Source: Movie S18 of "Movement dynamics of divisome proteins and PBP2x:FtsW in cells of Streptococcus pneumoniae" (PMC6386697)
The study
The authors use TIRF microscopy, including single-molecule TIRF, to follow tagged cell division and peptidoglycan (PG) synthesis proteins in living, unencapsulated S. pneumoniae, an ovoid bacterium. FtsZ is a tubulin homolog whose filaments move by treadmilling; bPBP2x is a transpeptidase needed for septal PG synthesis.

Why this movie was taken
It tracks bPBP2x in cells carrying a temperature-sensitive FtsZ mutation, G107S, thought to impair GTP binding (strain IU14508, ftsZ(G107S) ht-pbp2x). Blue is bright-field and marks the cell outlines; cell interiors look black. Red is HaloTag-bPBP2x, labelled with a limiting amount (120 pM) of JF549 ligand so that only sparse molecules are visible. FtsZ itself is not labelled. Single panel, one frame per second, printed clock 0 to 180 s. A white scale bar is shown; its length is not stated in the material available (probably 1 µm).

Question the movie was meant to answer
How do single bPBP2x molecules behave in cells with this mutant FtsZ?

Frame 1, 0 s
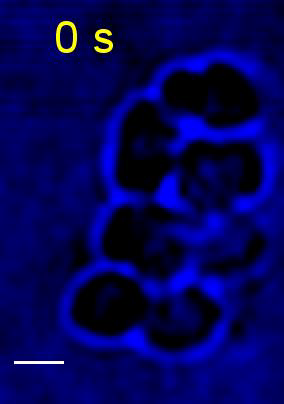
These pneumococci divide by building a new cross-wall at midcell. There, FtsZ filaments treadmill, adding subunits at one end and losing them at the other, and organise the division machinery. Within that machinery, FtsW polymerises glycan strands and its partner bPBP2x crosslinks them into septal peptidoglycan. Species differ in how far treadmilling steers these enzymes: in *E. coli* it is thought to carry inactive synthases around the septum, whereas in *B. subtilis* septal synthase runs are driven by wall synthesis and are not locked to FtsZ filaments (PMC10994842). Here, G107S probably weakens GTP binding and so disturbs FtsZ dynamics, which lets the experiment ask whether bPBP2x movement depends on FtsZ or is powered by wall synthesis itself. With sparse labelling, each signal should report one or a few bPBP2x molecules near the coverslip, while most bPBP2x stays dark and FtsZ must be inferred.

The cells sit in a compact cluster at different stages of division. The uppermost cell is pinched into two unequal-looking lobes, and the lowest pair meets at a deep cleft, consistent with late division or with two adjacent cells. Constriction has therefore apparently progressed in at least some of these mutant cells, though it may have begun before any FtsZ defect took hold. No labelled bPBP2x is discernible, but the label channel is displayed as almost pure black, background included, so its absence says nothing about whether the septa hold the enzyme.

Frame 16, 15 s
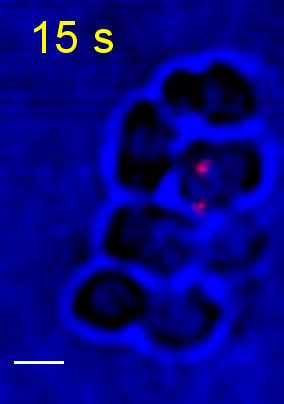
Labelled bPBP2x has become detectable, mostly in the right-hand member of the middle pair, and its molecules hop about the membrane instead of travelling steadily along a septum. From 9 s one signal sits in the left half of that cell and shifts by about 0.15–0.3 µm between successive seconds (assuming a 1 µm bar), moving toward the middle at 11–12 s and back to the left by 13–15 s. That is about ten times faster than synthesis-driven travel, and it reverses, so membrane diffusion is the likelier cause. Different molecules blinking or entering the TIRF zone could look the same.

A second signal, from 12 s, runs along the lower edge beside the neighbouring cell in steps of about 0.3 µm per second. It is just as mobile, although its cell is uncertain at that boundary. Weak single appearances in the cell below (13 s) and the faint right-edge cell (14 s) show that other cells carry label too. The display rendered the label channel black until about 9 s, so this onset does not mean bPBP2x has just arrived.

Elsewhere in this species, bPBP2x moves directionally at about 20 nm/s and also shows a diffusing fraction (PMC12214887), so 15 s is too short to judge whether the mutant FtsZ alters the directional part.

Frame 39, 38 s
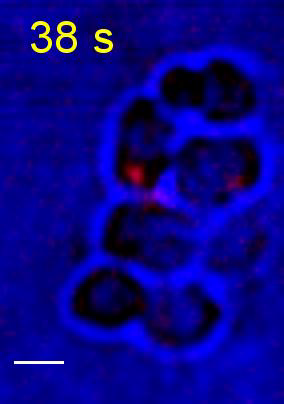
Labelled bPBP2x is now detectable in several cells, roaming the membrane instead of travelling steadily along a septum. In the right half of the right-hand middle cell, a signal is present in most seconds from 19 to 35 s. It keeps to a region roughly 0.4 by 0.6 µm (assuming a 1 µm bar), but within it usually shifts 0.15–0.5 µm from one second to the next and reverses often. Only at 25–27 s does it hold within about 0.1 µm, too briefly to show capture by a divisome. At times a second signal appears in the same cell, so more than one molecule may contribute.

bPBP2x also shows along the boundary with the cell below (27–31 s), brightly near that cell's left end (33–34 s), briefly near the top of the lowest left cell (37 s), and near the lower end of the left-hand middle cell (38 s). bPBP2x is membrane-anchored and cannot cross between cells, so signals in separate cells are different molecules. Positions near cell ends suggest enzyme diffusing away from midcell, though septa are not marked. Stronger background speckle by 38 s suggests rescaled contrast, so brightness does not report molecule number.

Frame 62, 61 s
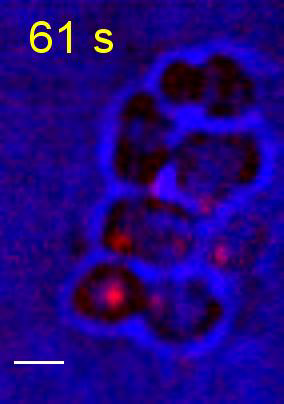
Labelled bPBP2x still appears mostly in short visits at the membrane, so much of what is visible is probably enzyme diffusing outside active divisomes. At the boundary below the right-hand middle cell, strong signals recur at 41, 44, 47–52 and 55–60 s, with dark gaps between. That edge is therefore revisited, by one blinking molecule or several. In the cell below, a bright signal at 58–61 s shifts by 0.3–0.5 µm between successive seconds (assuming a 1 µm bar), against about 20 nm for directional movement. In the faint cell at the cluster's right edge, signals at 57 and 61 s lie roughly 0.35 µm apart, but nothing links them.

One molecule behaves differently. In the right cell of the lowest pair, just beside the cleft, a weak signal can be followed from about 46 s. It stays within about 0.1 µm until about 57 s and lies only slightly farther from the cleft by 61 s. It is held there, or has just begun to move slowly, as expected of enzyme bound in a complex. At 61 s the pair's left cell shows bPBP2x near its centre, for that second only.

Speckle has risen again, so brightness remains uninformative, and the role of G107S cannot be judged without a comparison strain.

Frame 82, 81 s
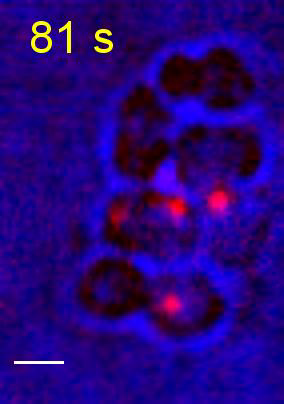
In the right cell of the lowest pair, one bPBP2x signal makes the first sustained, one-way movement of the movie. It is present in every second from 61 to 81 s, continuing away from the cleft toward the cell's middle in small steps. It covers about 0.3 µm relative to the cell (assuming a 1 µm bar), or roughly 15–16 nm/s, slowing for some seconds near 66–74 s before speeding up again. The whole cluster drifts at only about 5 nm/s, mostly in another direction. The speed falls within the spread reported for directional bPBP2x in this species, 19.8 ± 6.2 nm/s (PMC12214887), so the molecule is probably travelling with FtsW in an active complex despite G107S.

Its path runs roughly along the long axis of the pair, away from the cleft, not along the cleft where a septum would lie. The study's supplement describes such long-axis movement from this movie, and reports that G107S misplaces some planes of wall synthesis. A synthase following a misplaced plane would fit both, though neither FtsZ nor new wall is labelled here.

Elsewhere visits remain brief. The central signal in the pair's left cell is gone by 62 s, while signals in the cell above change position from second to second, probably from diffusing or newly visible molecules.

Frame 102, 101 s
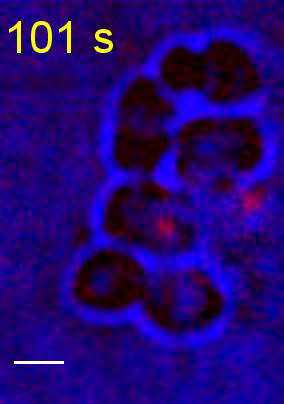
The slow bPBP2x run in the right cell of the lowest pair ends abruptly. The signal is still bright at 82 s; at 83 s a weaker one lies about 0.26 µm back toward the cleft (assuming a 1 µm bar), and from 84 s there is nothing. If this is the same molecule, it left its complex and began to diffuse, but a second molecule could account for the last sighting. Bleaching or leaving TIRF range may then have removed it. Directional travel was followed for about 25 s in all.

Other bPBP2x moves too fast and too irregularly for synthesis. In the cell above, signals alternate between the upper right edge and the upper left side or left end (82–85, 89, 91–92, 95 and 97 s), with two at once at 82, 89 and 91 s, so at least two molecules are present. By 100–101 s one lies deeper inside. In the pair's left cell, a bright signal crosses the middle at 86–88 s, moving about 0.3 µm each second. Below the right-hand middle cell, a signal shifts nearly 0.5 µm between 83 and 84 s.

One slow run therefore remains the only candidate for active synthesis, too few to gauge the G107S effect.

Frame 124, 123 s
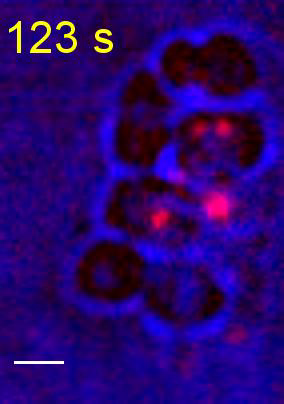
Most bPBP2x visible now is roaming the membrane, probably as enzyme not engaged in synthesis. The cell above the lowest pair shows this best. One signal is visible there in nearly every second from 100 to 123 s and can be followed as a likely single molecule. It goes from the cell's middle to the upper left end by about 105 s, stays in that end until about 115 s, then returns to the middle and wanders there. Its steps are typically 0.25–0.3 µm per second (assuming a 1 µm bar), against 20 nm for directional movement, and correspond to diffusion at about 0.02 µm²/s.

Even at the left end between 105 and 115 s it keeps jumping within an area 0.3–0.4 µm across, so it is probably turning around in the curved membrane of the pole, not held by a partner. Replacement by another molecule during one of the dark seconds is possible.

The right-hand middle cell shows two labelled molecules at once at several moments from 118 s, about 0.5 µm apart at 123 s. Strong signals around the faint right-edge cell are intermittent. No second slow run appears, so the effect of G107S remains unresolved.

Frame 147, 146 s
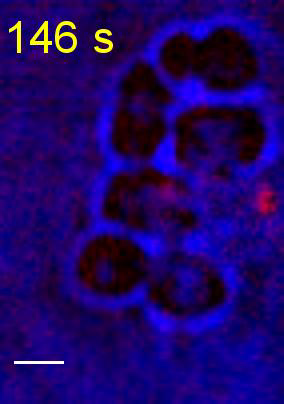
Fewer labelled bPBP2x molecules are in view, and no bright one makes a slow, directed run. The four clear signals at 123 s, including the two in the right-hand middle cell, are gone or faint within two or three seconds. Such short visits suit enzyme diffusing out of TIRF range. Photobleaching probably adds to the thinning and need not mean that bPBP2x is leaving the membrane.

The strongest signals lie between the right-hand middle cell and the faint right-edge cell, and recur from 125 s onward. They show at 125–126, 128, 131, 133, 135 and 139 s, then in every second from 141 to 146 s. Successive positions mostly differ by 0.2–0.7 µm (assuming a 1 µm bar), where directional movement would cover 20 nm per second, so this is a diffusing molecule or several in turn. With so indistinct an outline, neither a pole nor even the cell can be assigned confidently. A much weaker signal at the far side of the faint cell stays within about 0.1 µm from about 135 s. It may be bPBP2x held in place or a dye molecule stuck to the glass.

In the cell above the lowest pair, weak bPBP2x shows near the upper right edge at 138 s and deeper in at 146 s, too intermittently to count as a track.

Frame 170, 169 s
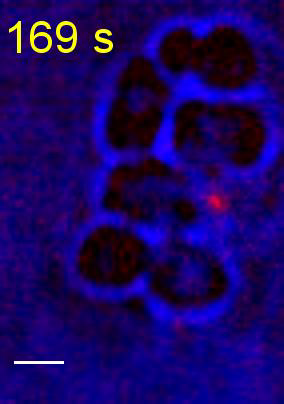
BPBP2x remains mostly in rapid diffusion along the membrane, with visits of a second or two, and again no molecule can be followed on a slow, one-way run. Around the faint right-edge cell, two clear signals about 0.6 µm apart at 153 s (assuming a 1 µm bar), and two again at 154 s, probably mark two molecules. Different molecules lighting up in turn could therefore produce some of the jumps there. The weak, nearly stationary signal at that cell's far side persists until about 159 s, within about 0.1 µm, and then fades. It is the steadiest signal of this interval but does not advance.

Below the right-hand middle cell, strong signals come and go at 157, 160–161 and 166–167 s, and successive ones usually lie several tenths of a micrometre apart, against 20 nm per second for synthesis-driven travel. Another is bright at 169 s only.

In the lowest pair's left cell, bPBP2x shows near the middle at 149 s, about 0.4 µm away at 150 s, and is gone by 151 s. Late molecules still reaching view suggest that bleaching has not exhausted the labelled pool, although many seconds between 155 and 169 s show few or none.

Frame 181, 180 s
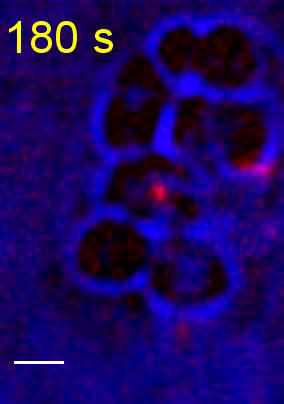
Most visible bPBP2x is still exploring the membrane faster than septal synthesis would carry it, with one possible exception as the movie ends. Around the lower right edge of the right-hand middle cell, signals at 173, 174, 176 and 178–180 s mostly lie about 0.3 to 0.7 µm apart (assuming a 1 µm bar), against roughly 20–40 nm expected from directional travel. This suggests diffusing enzyme or successive molecules, possibly in two neighbouring cells, since the boundary is unclear.

In the cell above the lowest pair, bPBP2x appears near the middle at 177 s and stays in view for the last four frames, shifting only about 0.1 µm in 3 s. That is far less than the diffusing molecule seen earlier in the same cell, so it may be held in a division complex or moving slowly along one. Four seconds cannot separate these. In the lowest pair's left cell a signal shows at 179 s only, and weak signals along the lower edge of the right cell form no track.

Across 180 s, the run that ended at 82 s, along the long axis of the lowest pair's right cell, remains the best case for slow directional bPBP2x despite G107S. It hints that such movement can persist, even off the expected septal plane, but cannot show whether its speed or frequency is normal.

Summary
Pneumococci divide by building a midcell cross-wall, where FtsZ organises the machinery and FtsW with bPBP2x makes septal peptidoglycan. Here FtsZ carries G107S, and only a few bPBP2x molecules are labelled. The cells keep their general shapes over 180 s, and the uppermost is already constricted at 0 s.

Labelled bPBP2x is seen from about 9 s, when the label channel stops being displayed as black, and then in different cells, mostly for seconds at a time. Most signals move 0.2–0.5 µm per second (assuming a 1 µm bar) and reverse. A likely single molecule in the cell above the lowest pair from 100 to 123 s diffuses at about 0.02 µm²/s and visits one pole. This fits membrane-anchored enzyme outside active complexes, though different molecules entering the TIRF zone contribute. One signal, in the lowest pair's right cell, instead stays put beside the cleft from about 46 s, advances slowly in one direction from 57 to 82 s at roughly 15–16 nm/s, and is lost by 84 s. It is probably an engaged enzyme, and its path runs along the pair's long axis. No second slow run is seen. At 177–180 s a nearly stationary signal appears in the cell above.

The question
The movie answers partly. Single bPBP2x molecules in this mutant mostly diffuse or show brief, shifting signals throughout, and occasionally stay nearly in place (46–57 and 177–180 s, and a weak signal near the right edge at 135–159 s). One moves slowly and directionally (57–82 s, about 0.4 µm), within the spread reported for bPBP2x in this species, 19.8 ± 6.2 nm/s (PMC12214887). Slow directional movement therefore seems possible despite G107S, which fits movement driven by wall synthesis. A later review of this work notes that pneumococcal synthase speed fell only about 25% when treadmilling was severely perturbed, and not with a milder perturbation (PMC10994842). The movie itself offers one run, no view of FtsZ and no wild-type cells, so it cannot show that treadmilling was altered or that bPBP2x speed is independent of it.

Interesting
The one slow run heads away from the cleft along the long axis of the pair, where a normal synthase would circle the septum. The study's supplement describes long-axis movement from this movie and misplaced planes of wall synthesis in G107S. Disturbed FtsZ may therefore misdirect the track while leaving the motor, wall synthesis, intact. Confidence is moderate for the direction and low for the cause. Label FtsZ and nascent peptidoglycan together with bPBP2x, and ask whether such runs lie on misplaced bands of new wall.

Visibly mobile signals outnumber the slow run, so G107S might shorten bPBP2x's stay in division complexes. Confidence is low, since bPBP2x also has a diffusing fraction in cells without this mutation (PMC12214887), and sparse labelling, blinking and TIRF depth limit tracks. Compare bound lifetimes and mobile fractions with wild type under identical labelling, with and without a bPBP2x-inhibiting β-lactam.

The uppermost cell has unequal-looking lobes from 0 to 180 s, whereas pneumococci usually divide near the middle. Disturbed FtsZ could misplace the ring. Confidence is low, because tilt or overlapping cells could look similar. Measure lobe sizes across many cells in three dimensions, with FtsZ labelled, against wild type.

